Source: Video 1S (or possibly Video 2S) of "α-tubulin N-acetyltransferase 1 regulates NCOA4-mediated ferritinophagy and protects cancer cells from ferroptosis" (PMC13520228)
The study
The authors reduce ATAT1, the enzyme that acetylates α-tubulin on lysine 40, in human cancer cell lines and test what this does to autophagy, metabolism, iron handling and cell death.

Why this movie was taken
It is one of a control/silenced pair used to follow autophagy in living cells. Human H1299 lung cancer cells stably express the tandem reporter mRFP-EGFP-LC3. LC3 marks autophagosomes. EGFP (green) is quenched after fusion with lysosomes while mRFP (red) remains, so yellow spots are read as autophagosomes and red spots as autolysosomes. Single panel, two colours overlaid; spinning disk confocal, 60x objective, 37 °C. Recording starts 24 h after siRNA transfection, one image every 20 min for 50 h (151 frames). No clock or scale bar is visible in the frames supplied.

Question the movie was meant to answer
Do the number and colour of LC3 spots in the cells change over time, and if so, when and how?

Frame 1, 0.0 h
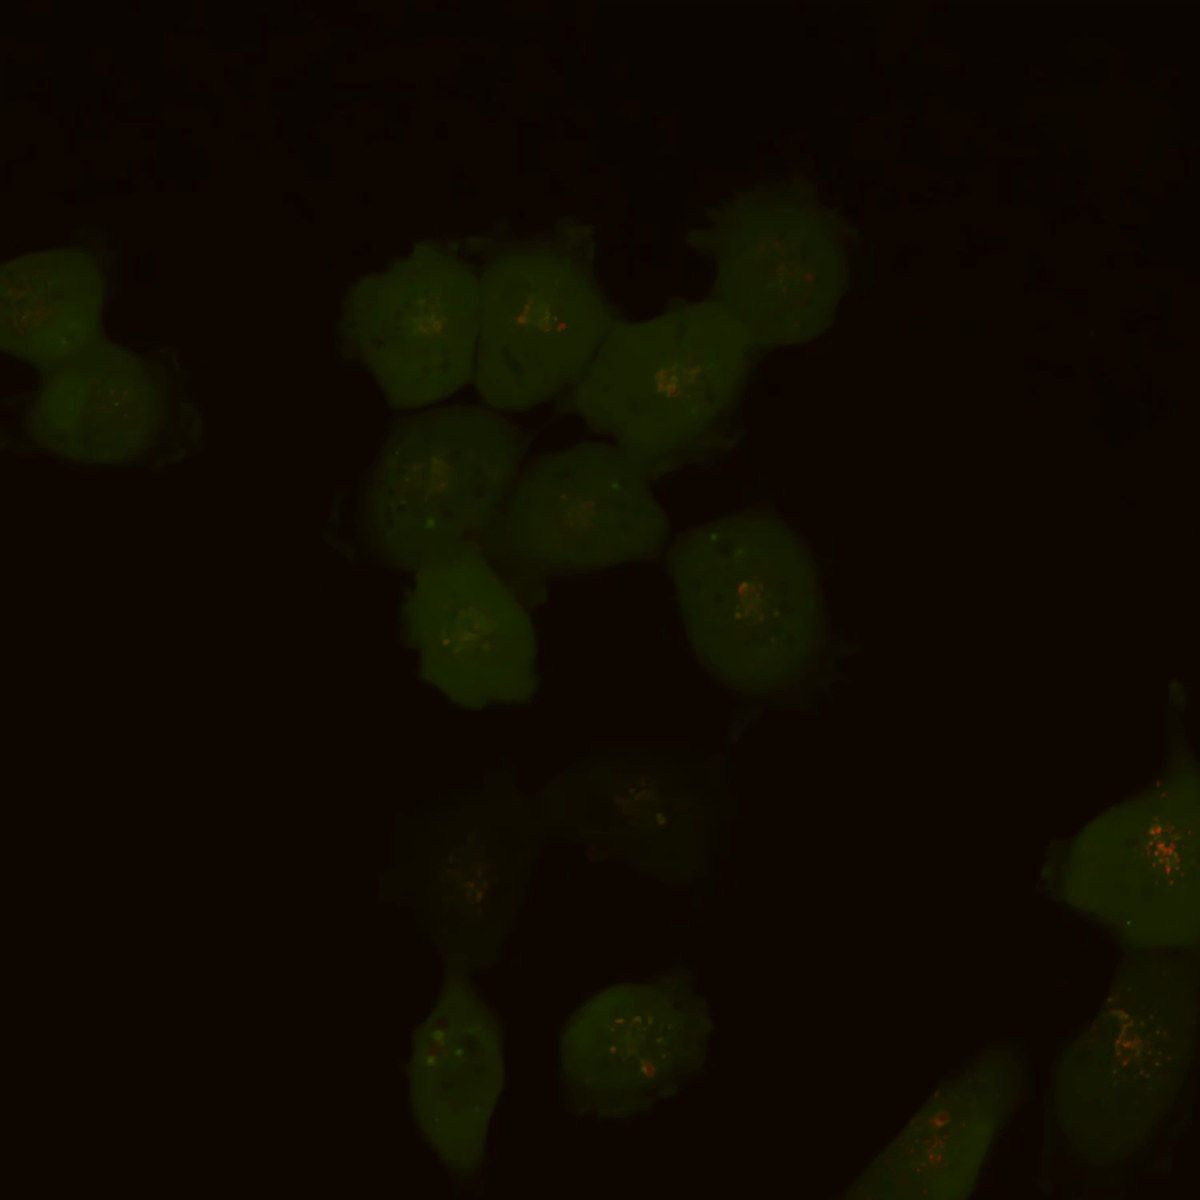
These H1299 cells carry LC3 fused to both mRFP and EGFP, so each cell reports its own autophagy. Soluble LC3 fills the cell until it is attached to lipid on a forming autophagosome, where it concentrates into a spot that carries both fluorophores. After fusion with a lysosome, acid quenches EGFP while the tougher mRFP persists. Autophagosomes generally form throughout the cytoplasm and are carried by dynein along microtubules toward the centrosome, where lysosomes gather. ATAT1 acetylates those microtubules, so losing it could alter transport, fusion or autophagosome formation. Whether these cells received control or ATAT1 siRNA is not known.

At this point, 24 h after transfection, autophagy looks modest and basal. Most LC3 is still diffuse, giving an even, EGFP-dominated haze, and its brightness differs between neighbours, probably because they express different amounts of reporter. Nearly every cell also has a compact cluster of small spots, probably beside the nucleus near the centrosome. Many are mRFP-dominated, consistent with autolysosomes, and others keep both signals. A few cells hold isolated EGFP-rich spots away from the cluster, possibly young autophagosomes or LC3 aggregates. One frame cannot give flux: a spot count reflects both formation and clearance. The cells are well spread, some with ruffled edges, and show no obvious sign of dying.

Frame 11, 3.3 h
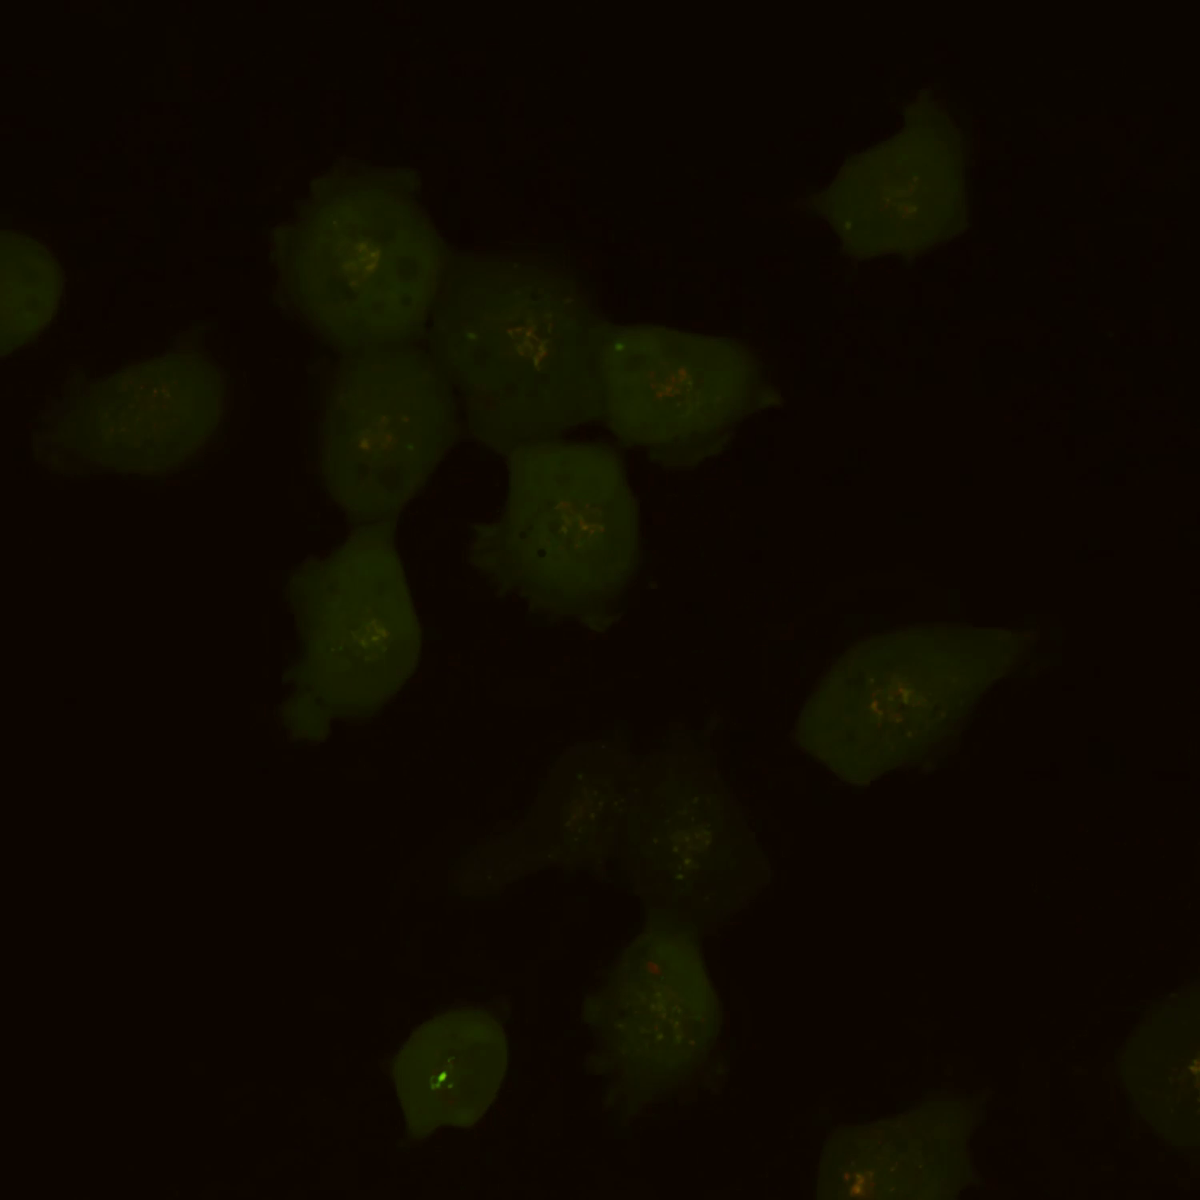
Basal autophagy continues while the cells migrate, but its compartments already look less acidic on average. Most cells keep a compact, probably pericentrosomal cluster even as they change shape and trade neighbours. Spot density barely changes, yet mRFP falls from about 60-65% to little more than half of the spot signal across the field, so the mRFP-rich clusters of the start give way to dual-signal ones. New autophagosomes, clearance of old autolysosomes or weaker acidification could all do this. One cell separates from the group, drawing out a thin tether that is gone by about 2.7 h.

The small cell at the bottom of the group stands out: its bright EGFP-rich bodies, one of them ring-shaped at 0.3-1.0 h, draw together into one intense focus with small satellites as the cell becomes more compact. The LC3 there is evidently not in strongly acid compartments, perhaps because of clustered autophagosomes, stalled fusion or aggregation.

Elsewhere, single EGFP-rich spots recur near the edges of several cells for an hour or more. Because autophagosomes usually mature within tens of minutes, this favours aggregates or slow-maturing structures over the young autophagosomes suggested earlier, though 20-min sampling cannot exclude replacement.

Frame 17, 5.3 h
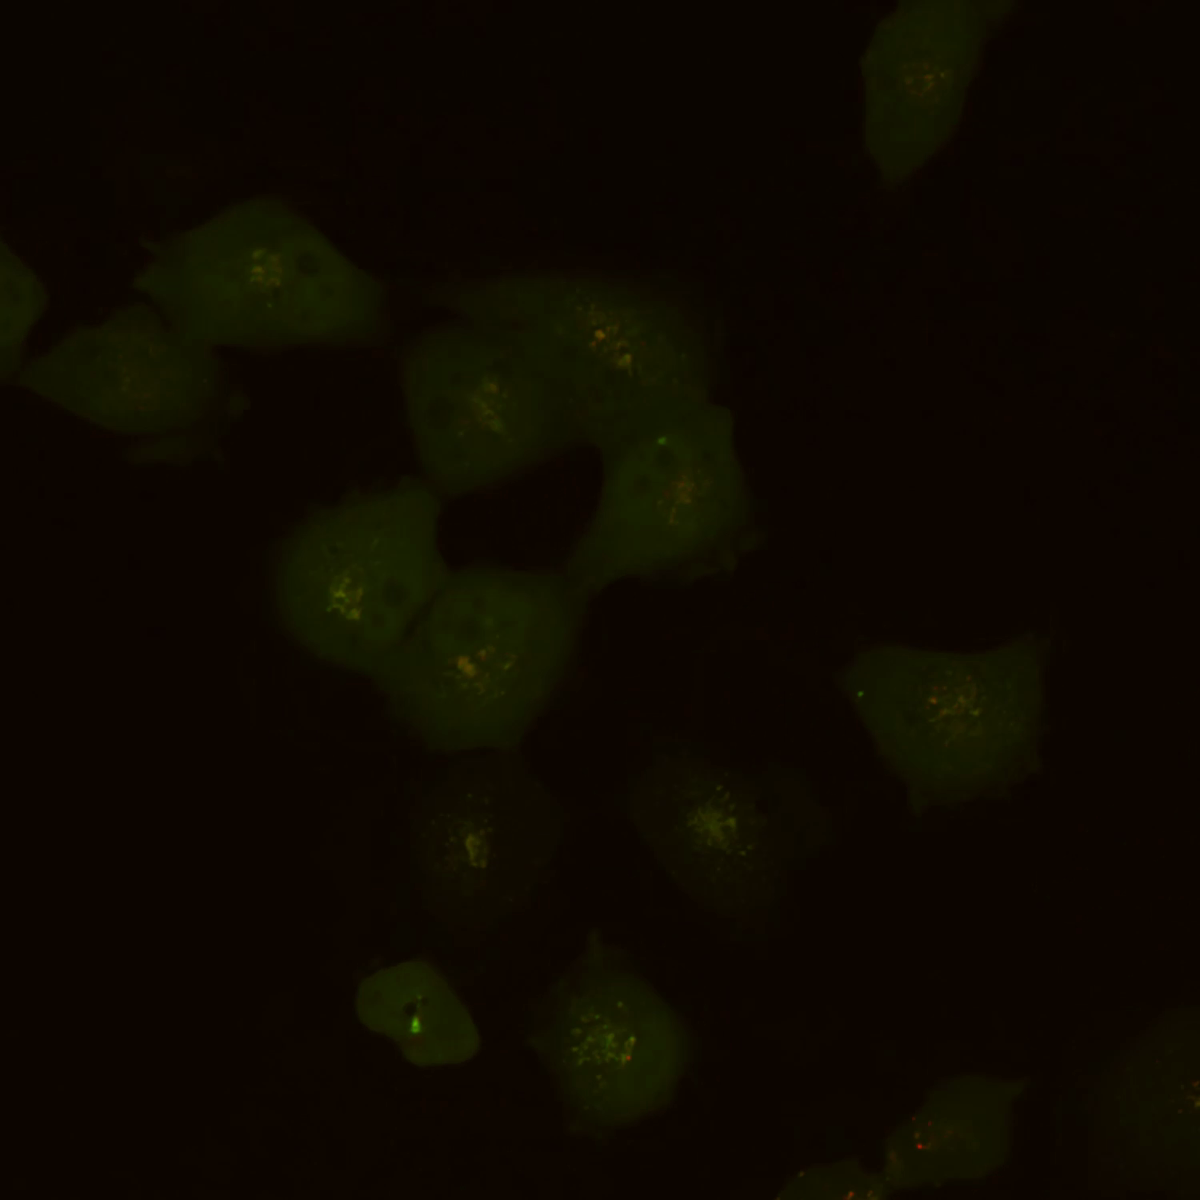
Most cells now carry mainly dual-signal LC3, although spot density has risen only slightly. mRFP and EGFP contribute about equally to spot signal across the field, and a few cells show it best: the two dim cells below the group part by about 4 h, and their scattered spots become brighter, compact clusters by 5.0-5.3 h; the neighbour beneath them also gains dual-signal spots. EGFP is therefore not fully quenched there, which could mean more autophagosomes forming, slower fusion or weaker acidification. Gathering of spots is probably dynein-driven, though a focus shift could contribute. Some cells still keep mRFP-rich spots, so the shift is widespread but not uniform.

The small compact cell keeps its EGFP-rich focus throughout, lying beside a dark vacuole-like space from about 4.0 h. A single EGFP-rich spot also recurs in one group member in every frame. Such persistence strengthens the case for aggregates or stalled compartments.

Meanwhile the cells keep migrating: one crawls to join a neighbour that had stretched its contact with the group into a thin bridge, and together they enclose a cell-free gap.

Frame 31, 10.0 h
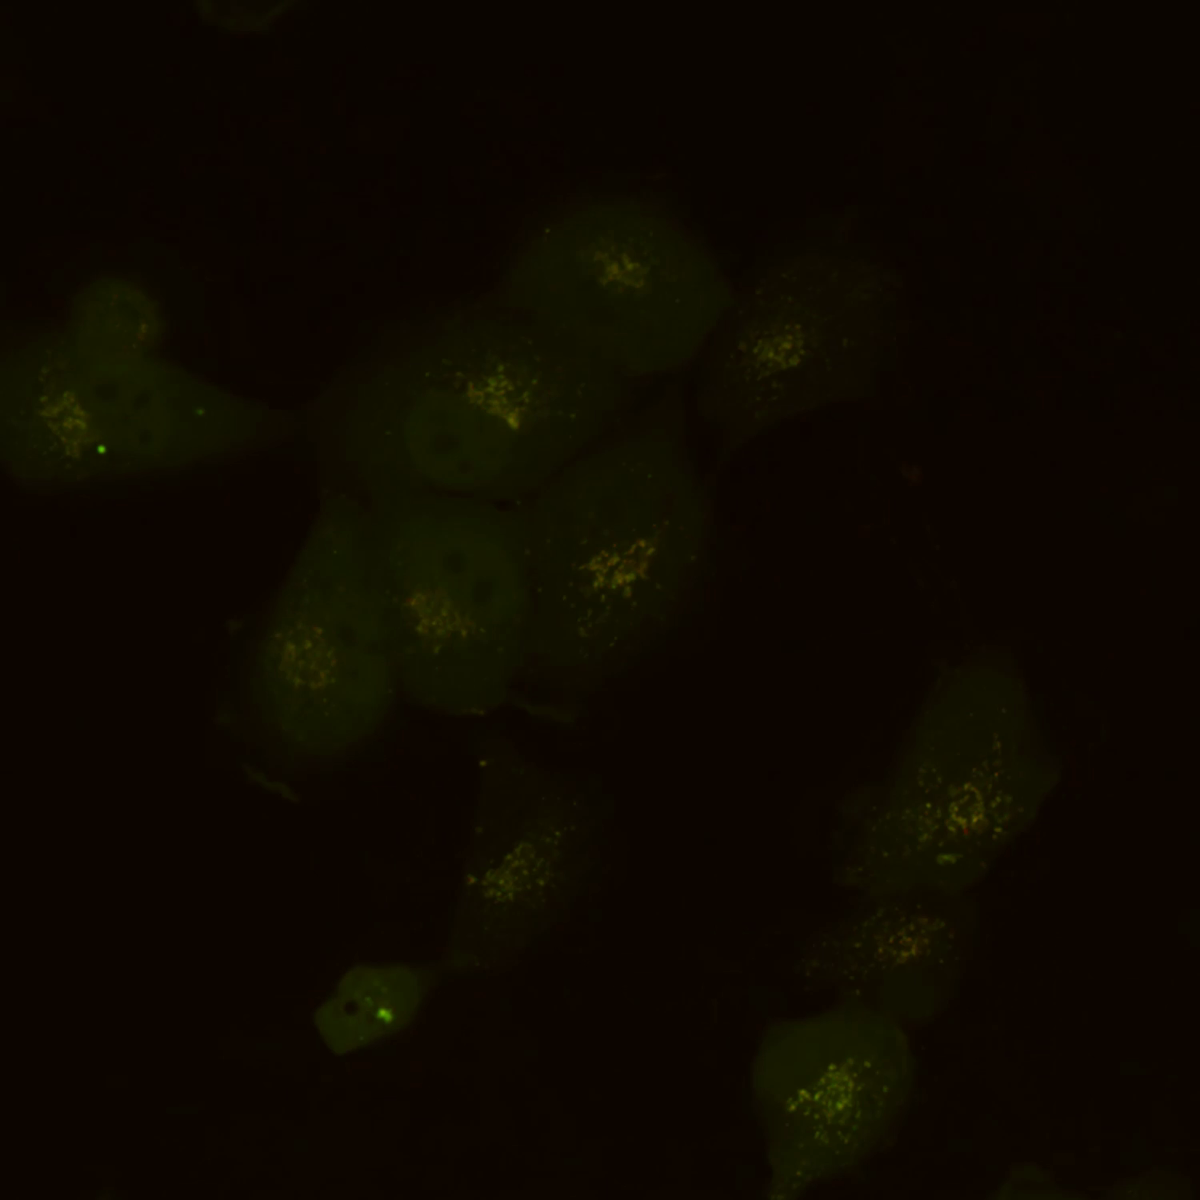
LC3 is now building up on membranes in most cells, so the rise first seen in a few has become widespread. From about 7-8 h the sparse clusters in the main group fill with many small, mostly dual-signal spots, and by 10.0 h several cells have spots scattered beyond the cluster. mRFP-rich spots remain but do not take over, so autophagosomes, or autolysosomes not yet acid enough to quench EGFP, are accumulating. Formation may be outpacing fusion, or clearance may be slowing; the movie alone cannot separate these. The diffuse EGFP haze has fallen by about a third since 0 h, which fits LC3 moving onto membranes, though spreading or bleaching could contribute.

The small cell stretches out protrusions from about 7.7 to 9.3 h, then compacts again, still holding its EGFP-rich focus; it is alive and motile despite this apparently stalled or aggregated LC3.

The gap in the group shrinks to a slit at 7.0-7.3 h and is closed by about 7.7 h. A dim cell joins the group, and a tether links it to the separate cell at 9.3 h but is gone by 10.0 h.

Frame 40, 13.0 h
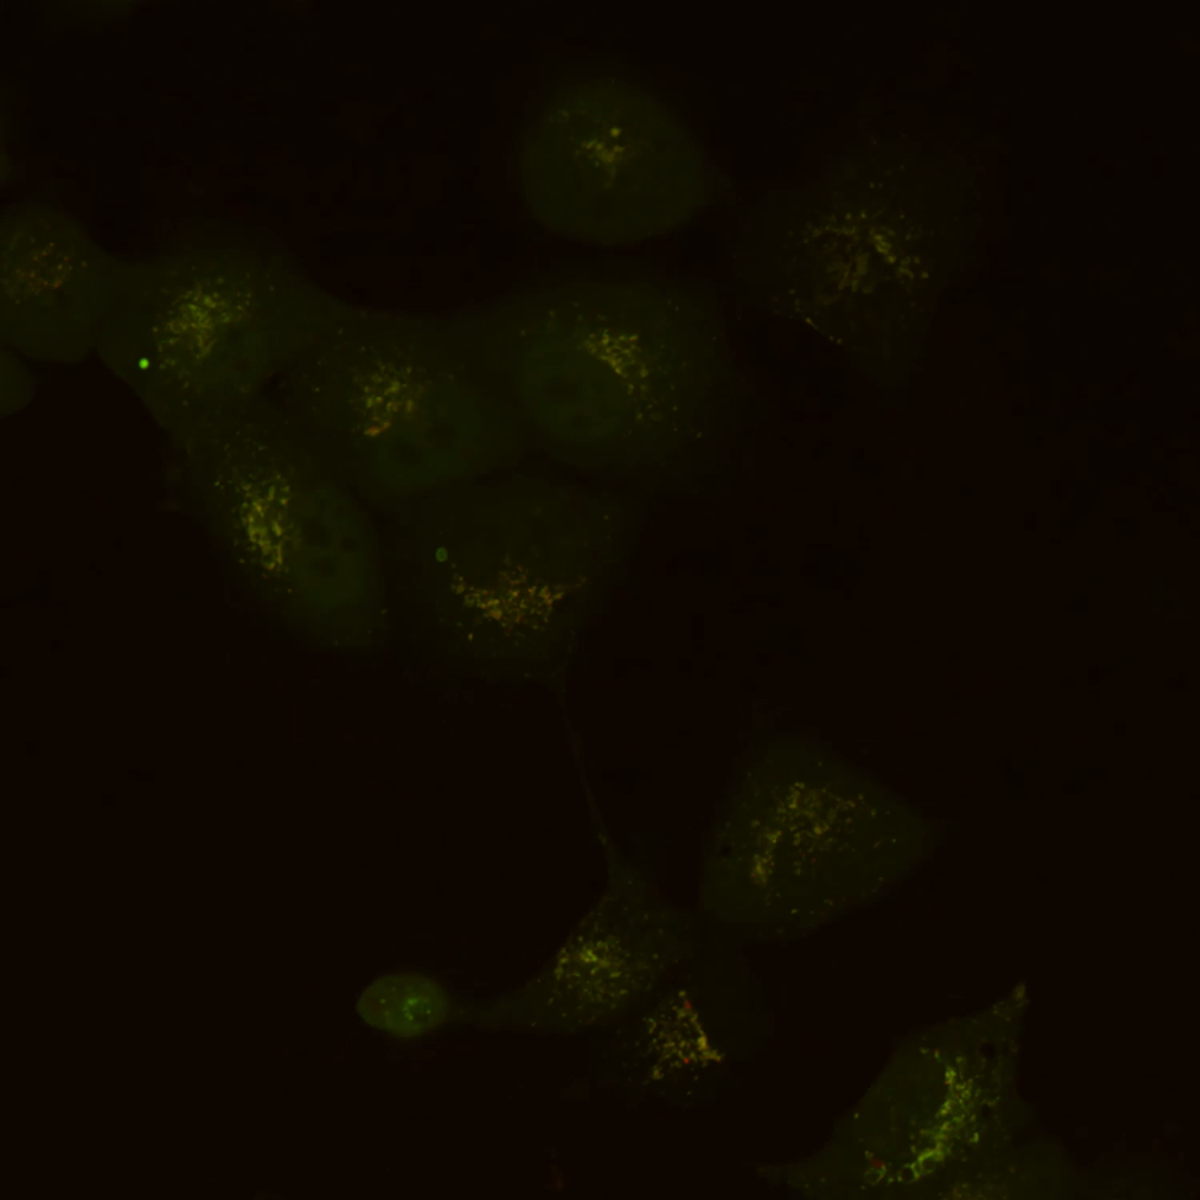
LC3 continues to build up on membranes, and the spots now occupy more of the cytoplasm. By 13.0 h many cells hold broad fields or arcs of small, mostly dual-signal spots, while the top cell, now detached from the group, keeps a small, compact cluster. EGFP therefore remains incompletely quenched across much of the population. The wider distribution could reflect more autophagosomes, less central gathering or cell spreading.

Fusion and acidification are evidently not blocked everywhere: one cell in the lower trio acquires larger mRFP-rich spots from 11.0 h, probably mature autolysosomes, among its dual-signal ones. Its brightest neighbour instead fills with EGFP-rich spots, and by 13.0 h LC3 outlines a few rings there, possibly enlarged autophagosomes or LC3-coated vacuoles.

The small cell's bright focus blurs at 10.3-10.7 h and is only weak and intermittent afterwards, so focus, dispersal or clearance could explain its loss. Small EGFP-rich spots still ring a dark vacuole to about 12.7 h, which suggests LC3 gathered at a swollen, poorly acidified compartment as much as a solid aggregate. The left cell's EGFP-rich spot does persist. Cells keep migrating, and the dim cell's broad bridge to the group thins to a tether.

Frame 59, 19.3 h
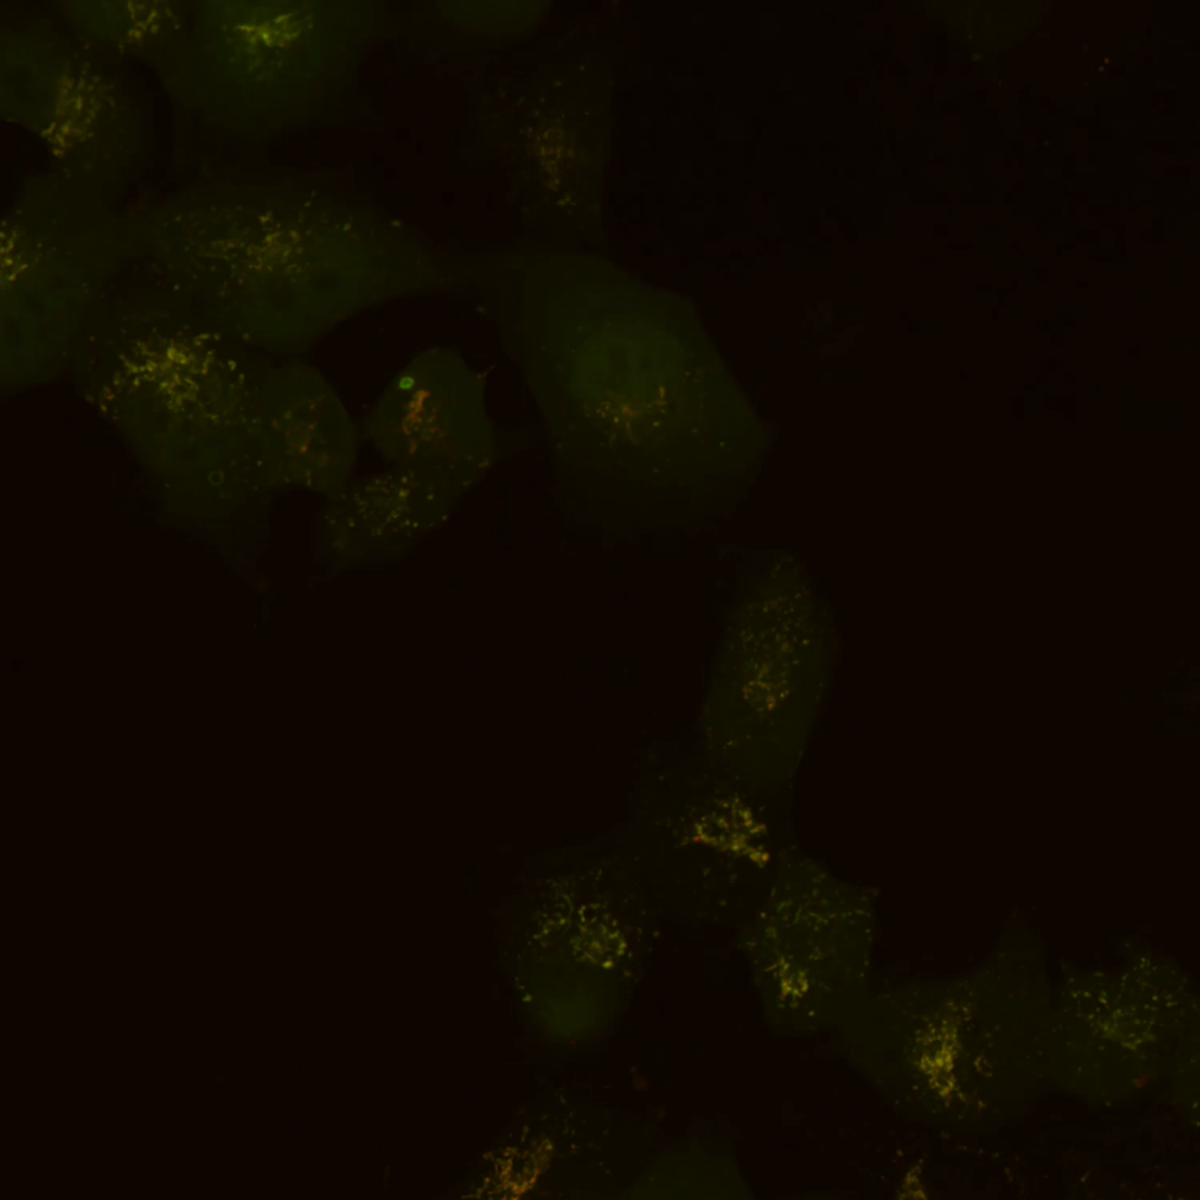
Several cells are now dividing, and division reorganises and partitions their LC3. The dim cell below the group rounds at 13.7 h and has two daughters by 14.7 h: one stays with the lower cells, the other crawls up to the group. The cell above the lower trio rounds by 14.0 h, its many small spots replaced by a few coarse ones, and also has two daughters by 14.7 h. The group's lowest cell follows at 18.3-19.3 h. Coarse, scattered spots fit mitosis, when the interphase microtubule array that gathers these organelles is rebuilt as a spindle; new autophagosome formation is also known to be repressed then (PMC7138195). Clusters of small spots soon re-form in the first two pairs. The bright EGFP-rich cell probably divides after 16.0 h.

The third mother's EGFP-rich ring is seen in nearly every frame and passes to only one daughter, so it is a long-lived, poorly acidified compartment rather than a normal autophagosome. The small compact cell lifts off by 14.3 h, and from about 16 h a blurred, spot-poor patch lies on or in the dim cell's lower daughter, perhaps the same cell.

Elsewhere LC3 spots keep increasing, by about a fifth in density since 13 h, and stay mostly dual-signal. Because divisions share out existing spots, per-cell counts no longer reflect only formation and clearance.

